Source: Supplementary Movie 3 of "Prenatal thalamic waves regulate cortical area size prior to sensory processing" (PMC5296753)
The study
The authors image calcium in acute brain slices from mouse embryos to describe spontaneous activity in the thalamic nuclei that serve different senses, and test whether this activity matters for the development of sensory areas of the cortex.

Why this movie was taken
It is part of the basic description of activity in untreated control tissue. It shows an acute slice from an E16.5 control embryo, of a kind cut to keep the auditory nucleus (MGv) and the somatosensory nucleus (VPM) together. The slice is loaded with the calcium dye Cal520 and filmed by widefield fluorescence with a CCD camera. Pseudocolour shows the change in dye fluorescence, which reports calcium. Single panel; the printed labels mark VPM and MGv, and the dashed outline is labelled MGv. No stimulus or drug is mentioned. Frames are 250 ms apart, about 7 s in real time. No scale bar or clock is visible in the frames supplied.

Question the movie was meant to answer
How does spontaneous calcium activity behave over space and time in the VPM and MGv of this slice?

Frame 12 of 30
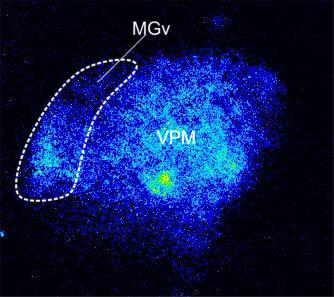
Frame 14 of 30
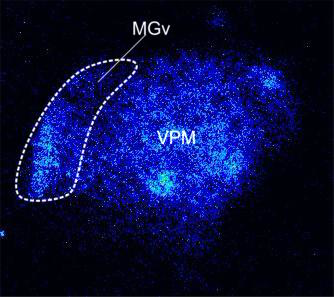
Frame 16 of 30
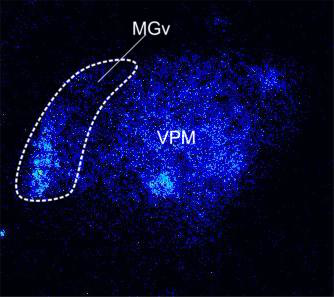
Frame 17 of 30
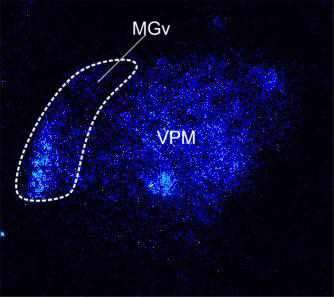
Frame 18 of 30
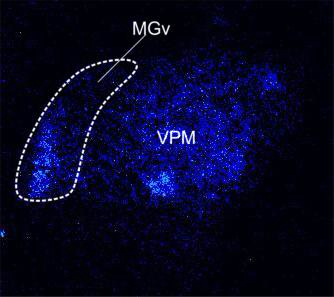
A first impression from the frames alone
The MGv response regrows with distance into a narrow band along its far edge. Frames: the weak rise enters from the VPM side in frames 9-10, but from frame 12 the strongest MGv calcium lies along the opposite edge. By frames 14-16 it is a strip running parallel to that edge, while MGv tissue facing the VPM and the upper MGv stay faint. Established: scattered light or passive decrement should weaken away from the source, and mature MGv has laminae and frequency order. Inference: these cells probably generate their own regenerative response, and the strip could be an early lamina or an excitable lateral population. It could also be a strip of better dye loading or healthier tissue.

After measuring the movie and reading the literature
Outer edge of auditory thalamus glows strongest
In the one filmed calcium wave that runs from the touch area into the auditory area of an embryonic mouse thalamus slice, the outer rim of the auditory area lights up last, and more strongly than the tissue before it; a similar rim in the visual area of one other slice was just as bright whichever way the wave ran, which suggests a fixed local difference and not a wave that regrows with distance.

The first test that matters cannot be run: the supplied movies hold only one wave in the MGv, and no resting dye image. What follows is one MGv event plus dLGN analogues.

The strip is real. As the wave crosses from VPM into the MGv, its size falls from 2.6 display units near the origin to 0.92 inside the MGv, then recovers to 1.26 in a narrow strip along the far edge. From frame 12 the strip exceeds inner MGv in nine of nine row blocks. Its lead grows from 1.3-fold in frame 12 to about 3.5-fold in frame 20.

The word "regrows" is not supported. Half-rise moves smoothly, from frame 8.4 at the VPM edge to 9.4 in inner MGv and 10.05 in the strip, and the strip rises once. Part of its later prominence is faster decay in inner MGv (tau 3.8 frames) beside an ordinary decay in the strip (5.0; VPM core 4.9).

The best available comparison is the visual nucleus. Movies 1 and 2 appear to show one slice (fine peak patterns, r = 0.84 after alignment). In one wave the outer dLGN leads, in the other it lags, yet its rim is brighter than the inner part by similar factors, 1.57 and 1.43. There, brightness follows place and not distance travelled. Movie 5 has a milder rim (1.21). Against this, all four waves in Movie 6 show almost none (1.05-1.13), though that movie nears its display ceiling. A clear rim is thus present in 3 of 7 dLGN waves. The rim does not last longer in Movies 1 and 2 (half-width 8.1 against 9.8, and 8.2 against 8.8 frames), so only size, not duration, has support beyond the main movie.

Scattered light is unlikely: the strip peaks three frames after the VPM edge. An active response fits, and the paper already shows that dLGN-VPM waves need TTX-sensitive channels and are abolished by carbenoxolone.

Why the rim is brighter is untested. Resting dye looks stronger near the pial surface in Fig. 2a and pre-wave noise is marginally higher in the rims, favouring loading or optics. Thalamic neurons are also born lateral first (PMC5933804), and the MGv outline may include other tissue.

The paper pictures this same event in Fig. 2d, strip included; the passages I read do not mention it. Supplementary Fig. 4's image stayed unopened. Resting Cal520 and a dF/F map over the eight MGv-VPM waves of Fig. 3a would settle it. Low to modest interest.

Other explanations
Percentages overlap; 1 and 2 are possible causes within the best explanation.
1. Dye loading or optics at the slice edge (about 40%). For: Cal520 AM was bath-loaded; resting dye looks brighter at the pial margin in Fig. 2a; pre-wave noise, a weak proxy for resting light, is higher in the rim (Movie 1: 35.0 vs 31.8; Movie 2: 24.1 vs 20.2; main: 13.3 vs 11.7). Against: block sd is about 1.6 in the main movie and 3-6 in the others, so these differences are marginal; dye amount alone does not predict the strip's slower decay.
2. Earlier-born or more excitable outer cells (about 20%). For: outside-in, lateral-to-medial birth order in the thalamus (PMC5933804); in Fig. 2a E14.5-induced tdTomato is weaker at the outer rim, where calcium is largest. Against: no marker or excitability test in this slice; Movie 6 lacks a clear rim.
3. Regrowth with distance, literal form (about 7%). Against: smooth single front; in the dLGN the gain does not depend on direction (one slice). An active local response is compatible with the data and is already the paper's view (TTX and carbenoxolone abolish waves).
4. Scattered VPM light as the source of the strip (<5%). It should fall with distance and follow the VPM; the strip peaks 3 frames after the VPM edge. It may contribute to the faint inner MGv signal.
5. The drawn outline includes non-MGv tissue, and the strip is the active MGv proper (about 15%). Fig. 2a also shows the medial part of its outline without calcium. No marker to test it.
6. Display or compression artefact (<3%): 9 of 9 blocks in six frames; but the scale is display units.

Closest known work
Nearest: PMC5296753 (opened, source): the same event pictured, active waves shown; what is left is the measured strip and rim, undescribed there. PMC5933804 (opened, passages): EdU birthdating shows a lateral-to-medial, outside-in gradient across the thalamus, MGv and dLGN among the earliest born; no calcium imaging, so only a possible cause. PMC5330090 (opened, passages): mouse MGv has lateral and medial compartments projecting to A1 and AAF; not embryonic, not about waves. PMC3078334 (search abstract only, not opened): physiology of auditory thalamus subdivisions. Six title-and-abstract searches returned no paper on amplitude differences within embryonic MGv waves; that is a limited search.

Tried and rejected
Second ignition in the strip: rejected, single monotonic rise, smooth front. Unusual decay in the strip: rejected, tau matches VPM; inner MGv and VPM edge decay fast. A long-lasting rim as a general rule: rejected, rim half-width is shorter in Movies 1 and 2; Movie 6 at 4 frames after peak is mixed (outer higher in 2 of 4, and one wave overlaps the tail of its predecessor). Pre-wave noise as a resting-dye map: it sees the off-tissue corner (Movie 1: 16.6 vs about 32 in tissue) but is marginal for the strip and disturbed at frame edges in the main movie. Movie 6 as an absence control: weak, near the top of the colour scale, E17 enucleated embryo. Speed in um/s: not computed, no scale in the movie.

